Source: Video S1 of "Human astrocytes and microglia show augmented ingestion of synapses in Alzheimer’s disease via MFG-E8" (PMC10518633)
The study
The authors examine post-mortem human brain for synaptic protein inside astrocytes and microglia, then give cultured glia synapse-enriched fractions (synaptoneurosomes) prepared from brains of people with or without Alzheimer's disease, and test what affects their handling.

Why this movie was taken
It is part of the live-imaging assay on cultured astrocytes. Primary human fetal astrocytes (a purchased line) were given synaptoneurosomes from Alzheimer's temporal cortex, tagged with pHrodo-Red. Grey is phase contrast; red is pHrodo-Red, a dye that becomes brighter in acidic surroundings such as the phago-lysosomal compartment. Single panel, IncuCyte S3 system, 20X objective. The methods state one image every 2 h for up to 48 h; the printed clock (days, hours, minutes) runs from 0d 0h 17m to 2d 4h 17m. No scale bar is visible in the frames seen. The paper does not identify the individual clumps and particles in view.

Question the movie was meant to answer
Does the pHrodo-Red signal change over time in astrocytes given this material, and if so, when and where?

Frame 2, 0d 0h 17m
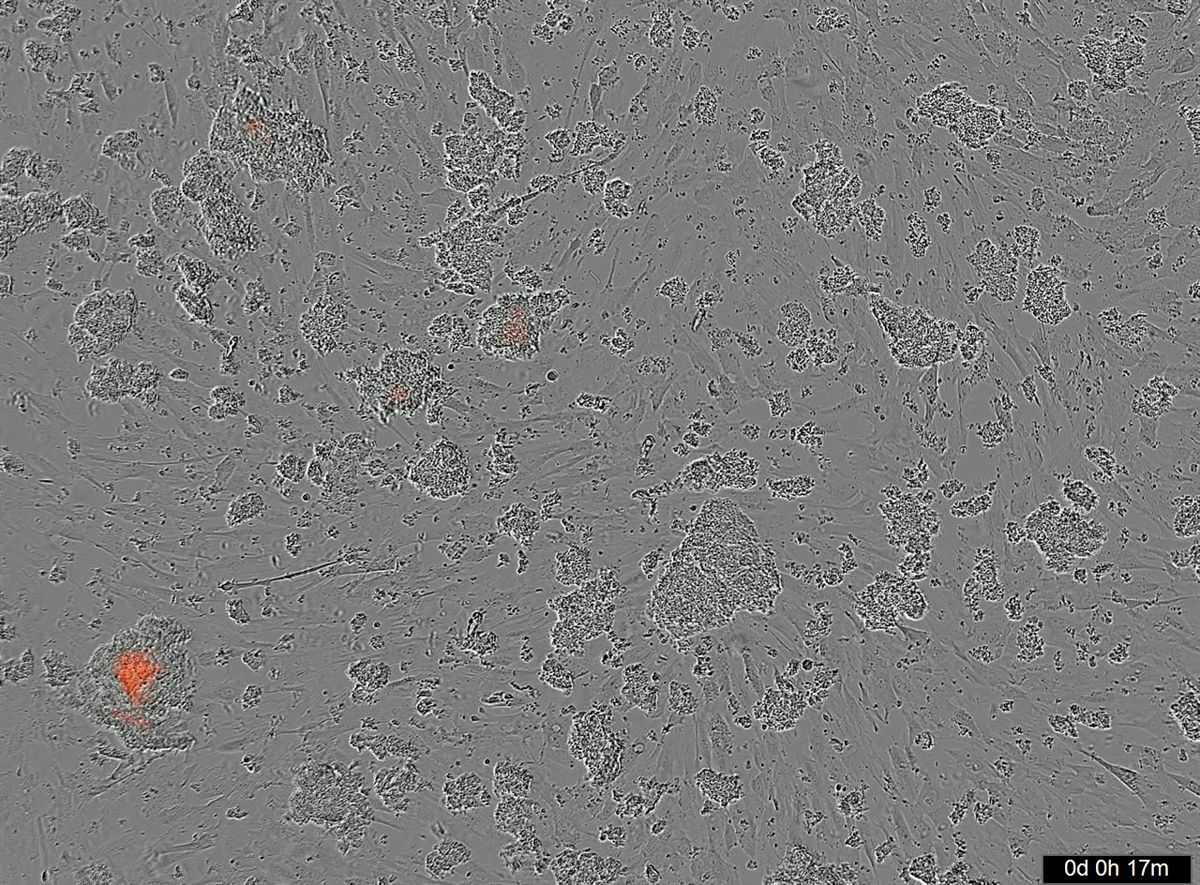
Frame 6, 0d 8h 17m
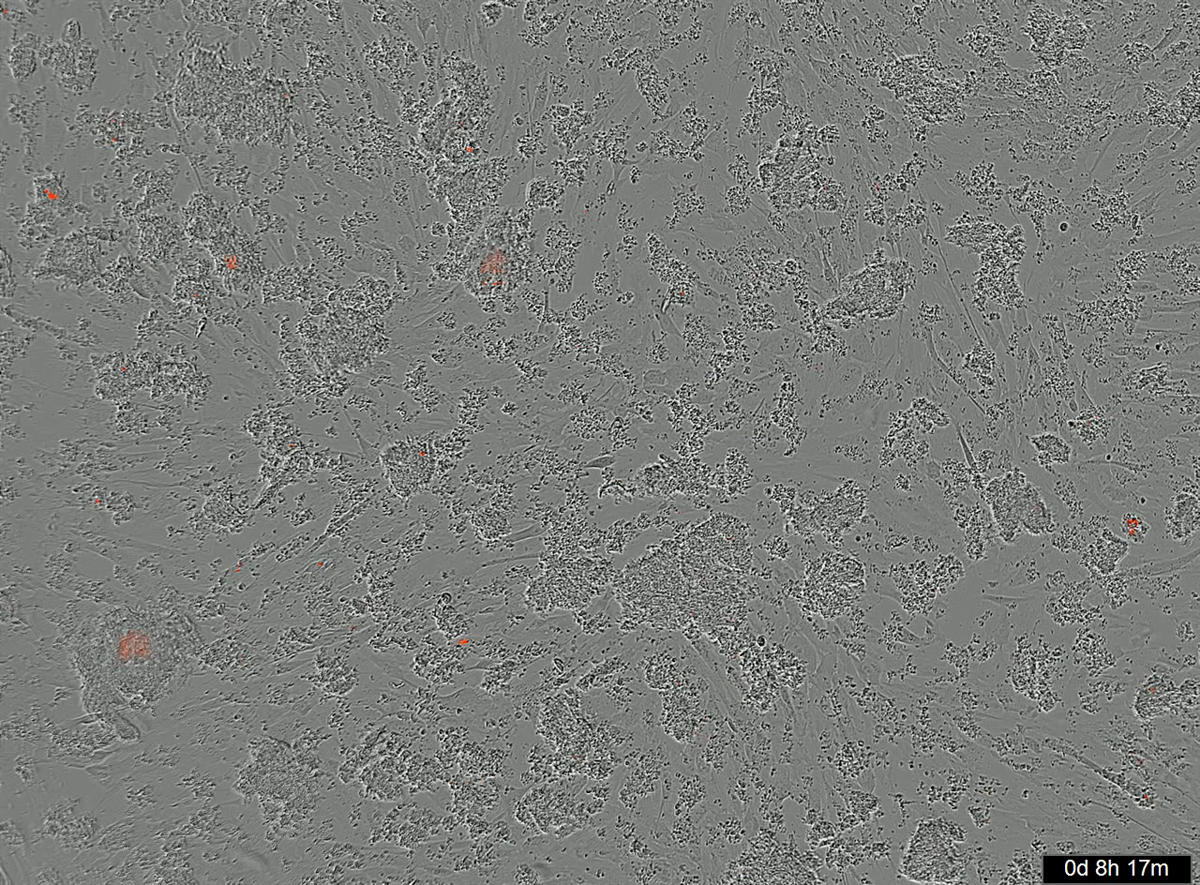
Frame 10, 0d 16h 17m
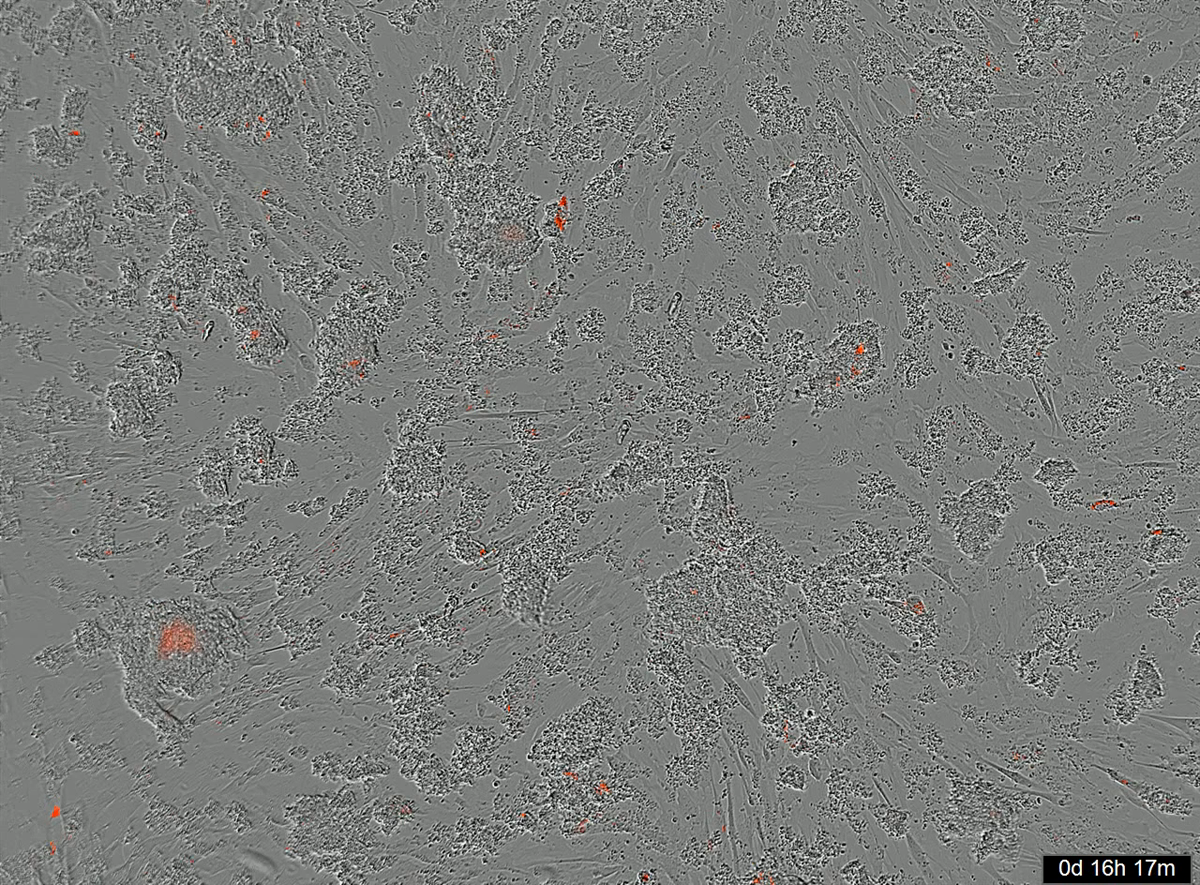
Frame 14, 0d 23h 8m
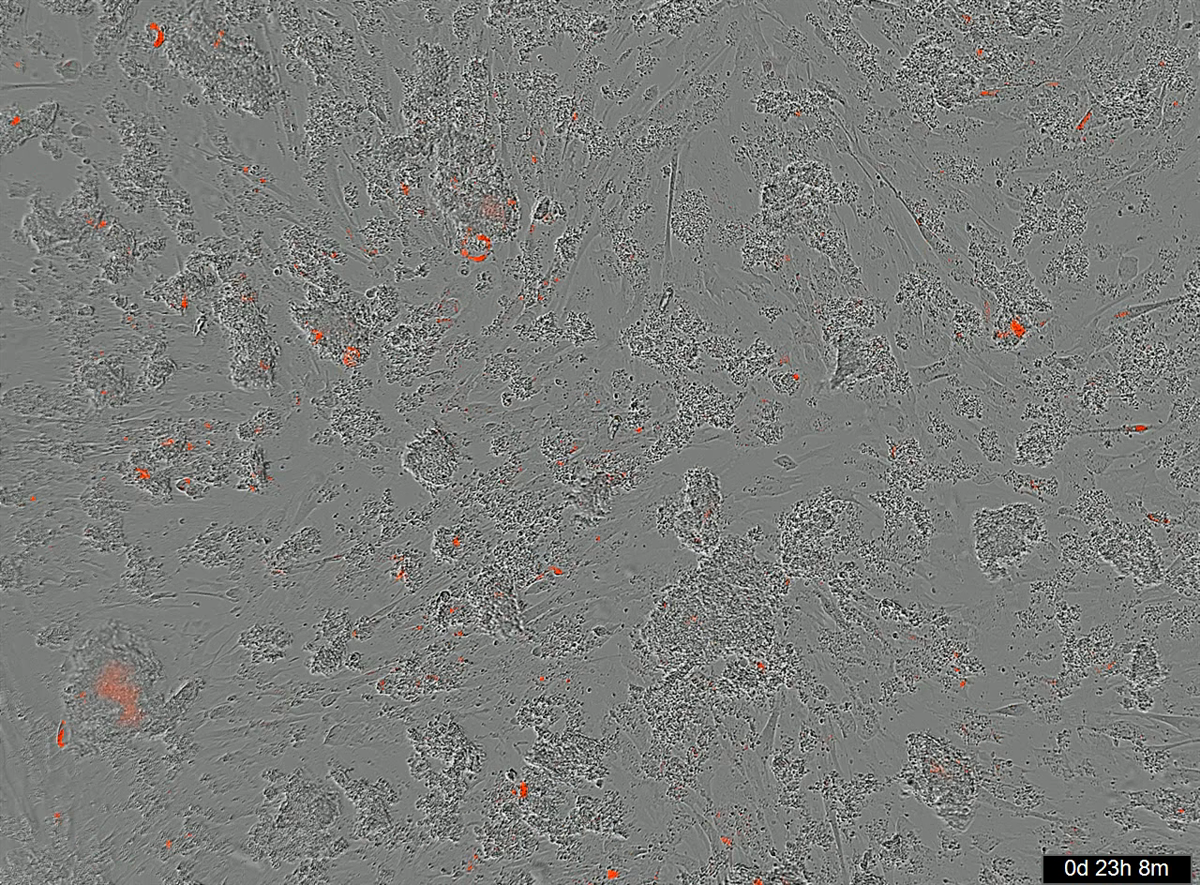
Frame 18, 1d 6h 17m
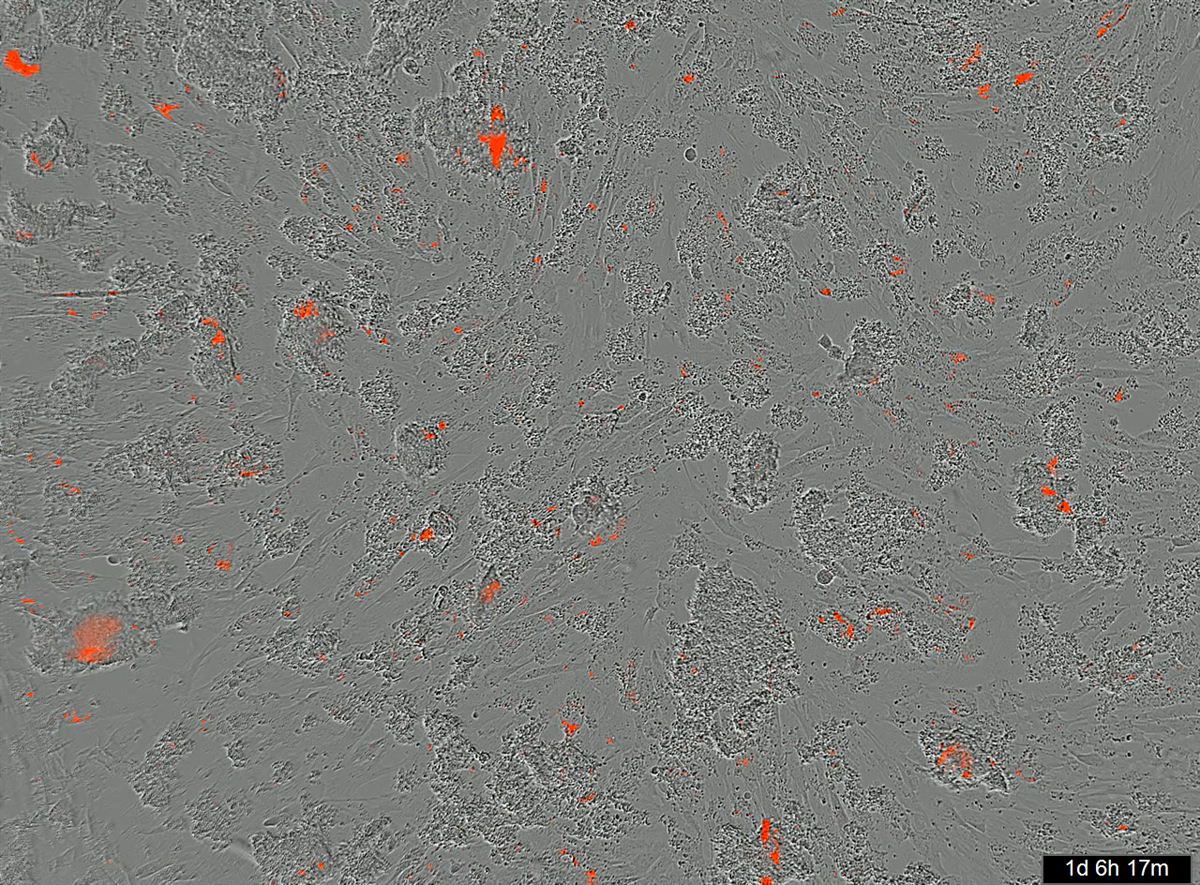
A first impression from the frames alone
Clumps lit at the start tend to be among the most strongly lit later, and the glow sits in the core. Frames: the lower-left clump has a lit core at 17 min and is one of the most intense deposits at 42 and 48 h. A second large clump is core-lit at 2 h. A large core-lit clump stands in roughly the matching place relative to the mound from 38 to 52 h, although it was out of view between and its identity is inferred. Most other clumps start dark. Inference: something already present in a clump may predict its later signal, such as dye load, lipofuscin autofluorescence in aged human tissue, trapped tissue fragments, or a coating that attracts astrocytes. If so, the number of such clumps that settle in a well would bias any comparison between Alzheimer's and control material. The upper clump lit at the start became intense by 30 h but was diffuse by 36 h, so the rule is not absolute.

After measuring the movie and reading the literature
Early clump glow is no reliable forecast
Two large clumps of brain-derived material already glow within minutes to two hours of being added to astrocytes, and all five clumps with any early glow are lit later, but so are three of four clumps that started dark, so the film does not show that early glow forecasts later glow.

The tests that would decide the cause were not possible: there are no cell-free, unlabelled, bafilomycin or depth images. The two tests that could be run did not support a strong claim. Early glow did not separate later-lit clumps from the rest (5 of 5 against 3 of 4, p 0.44; peak red p 0.21). Soft phase texture, my stand-in for thickness, did not track red (p 0.29 at the start, 0.64 late).

What is seen is narrower. Before addition there is no red. At 17 min a large lower-left clump has a lit interior, and at 2 h, with the stage moved, so does another; each holds nearly nine tenths of the red in its field. The lower-left one can be followed: it fades sevenfold by 8-10 h, then climbs to nearly three times its first value at 42-48 h. The reader's description of this clump is right. The right-hand clump at 38-52 h is probably the one seen at 2 h, given its neighbours and offset, but 32 h are missing and direct matching failed. Three faint starters also become lit, then fluctuate.

The rule breaks on the dark starters. Three of four become lit, including R2, as strong as the right-hand clump; only the largest, flat mound stays low. The nine clumps were chosen by eye, and tracking of 51 pieces was too poor late on to settle it.

For the early glow I favour residual dye fluorescence seen through a thick clump (about 45%), because it is present at 17 min, unsaturated and interior. Autofluorescence or uneven dye (about 25%) and early acidification (about 15%) remain open. The near-zero cytochalasin curve suggests such background is small on average. Later light probably includes real uptake, since sharp perinuclear deposits lie on and around clumps.

The single control field has clumps but no start-lit one. One field each cannot attribute this to disease, and removing four glowing windows narrows but does not abolish the late difference.

The paper's figures for this assay (4, 6, S3, S4) do not analyse clumps. Fig 4A's Alzheimer's panel appears to be this film's last frame, with two core-lit clumps presented as phagocytosis. The nearest opened work already asks for a bafilomycin control against pHrodo background. What remains is a modest technical caution: one clump can dominate early signal. It is not shown to forecast uptake.

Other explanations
(1) Autofluorescence (lipofuscin) or unevenly dyed material: about 25%. For: 2 strongly and 3 faintly lit clumps, the rest dark; part of R1 only. Against: A falls from 144k to 20k by 8-10 h, unless focus or settling does it; phase sharpness did not correlate significantly with A's red (rho 0.35, p 0.33). Filtering to 5 micron means clumps formed later but does not exclude lipofuscin granules.
(2) Early acidification by cells at or in the clump: about 15%. For: pH-sensitive dye; cytochalasin wells near zero. Against: 17 min is early, and A then fades.
(3) A clump property that attracts astrocytes and forecasts uptake: about 10%. For: 5 of 5 become lit. Against: 3 of 4 dark starters do too.
(4) Display threshold, saturation and focus alone: about 5%; they affect every value, but the lit cores far exceed pre-addition red.

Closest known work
Nearest opened: PMC12274743 (passages), pHrodo synaptosome protocol, which uses bafilomycin A1 to tell true pHrodo signal from background. Same: background in pHrodo synaptosome assays. Differs: microglia, no individual clumps. 
PMC5012892 (passages): IncuCyte pHrodo bioparticles with top-hat subtraction (20 micron radius) and threshold; macrophages. 
PMC12238831 (passages): pHrodo human synaptoneurosomes; takes steps against aggregation; no AD-control difference in the microglial uptake passage read. 
PMC8304827 (passages): pHrodo synaptosomes on prion astrocytes; nothing on start-lit clumps in passages read. 
PMC4813320, PMC12997214: search abstracts only, extracellular digestion of aggregates by macrophages or microglia. 
Left as new: only that a single clump can hold nearly 90% of an early field's red in this film; a technical point.

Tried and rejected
Thickness shown by soft phase texture: not supported. The earlier texture numbers were partly confounded because red overlay lowers green texture, so they are withdrawn as support. The claim that lit clumps share compactness is withdrawn: R2 narrows as it lights, but E and R2 do not soften as predicted (E +14.8, R2 -8.1, and the dark mound also softens by 11.5). Forecast by starting glow: not significant. Area as driver: area against late rho 0.20, p 0.16, and the largest mound stays low. First segmentation discarded; automatic tracks unreliable late. Four core-glow windows as the source of the AD/control gap: 17% of red; ratio 1.87 to 1.56 without them, one field pair, and the control was not trimmed likewise. Intensity-band split does not separate haze from cells (62% AD, 59% control).

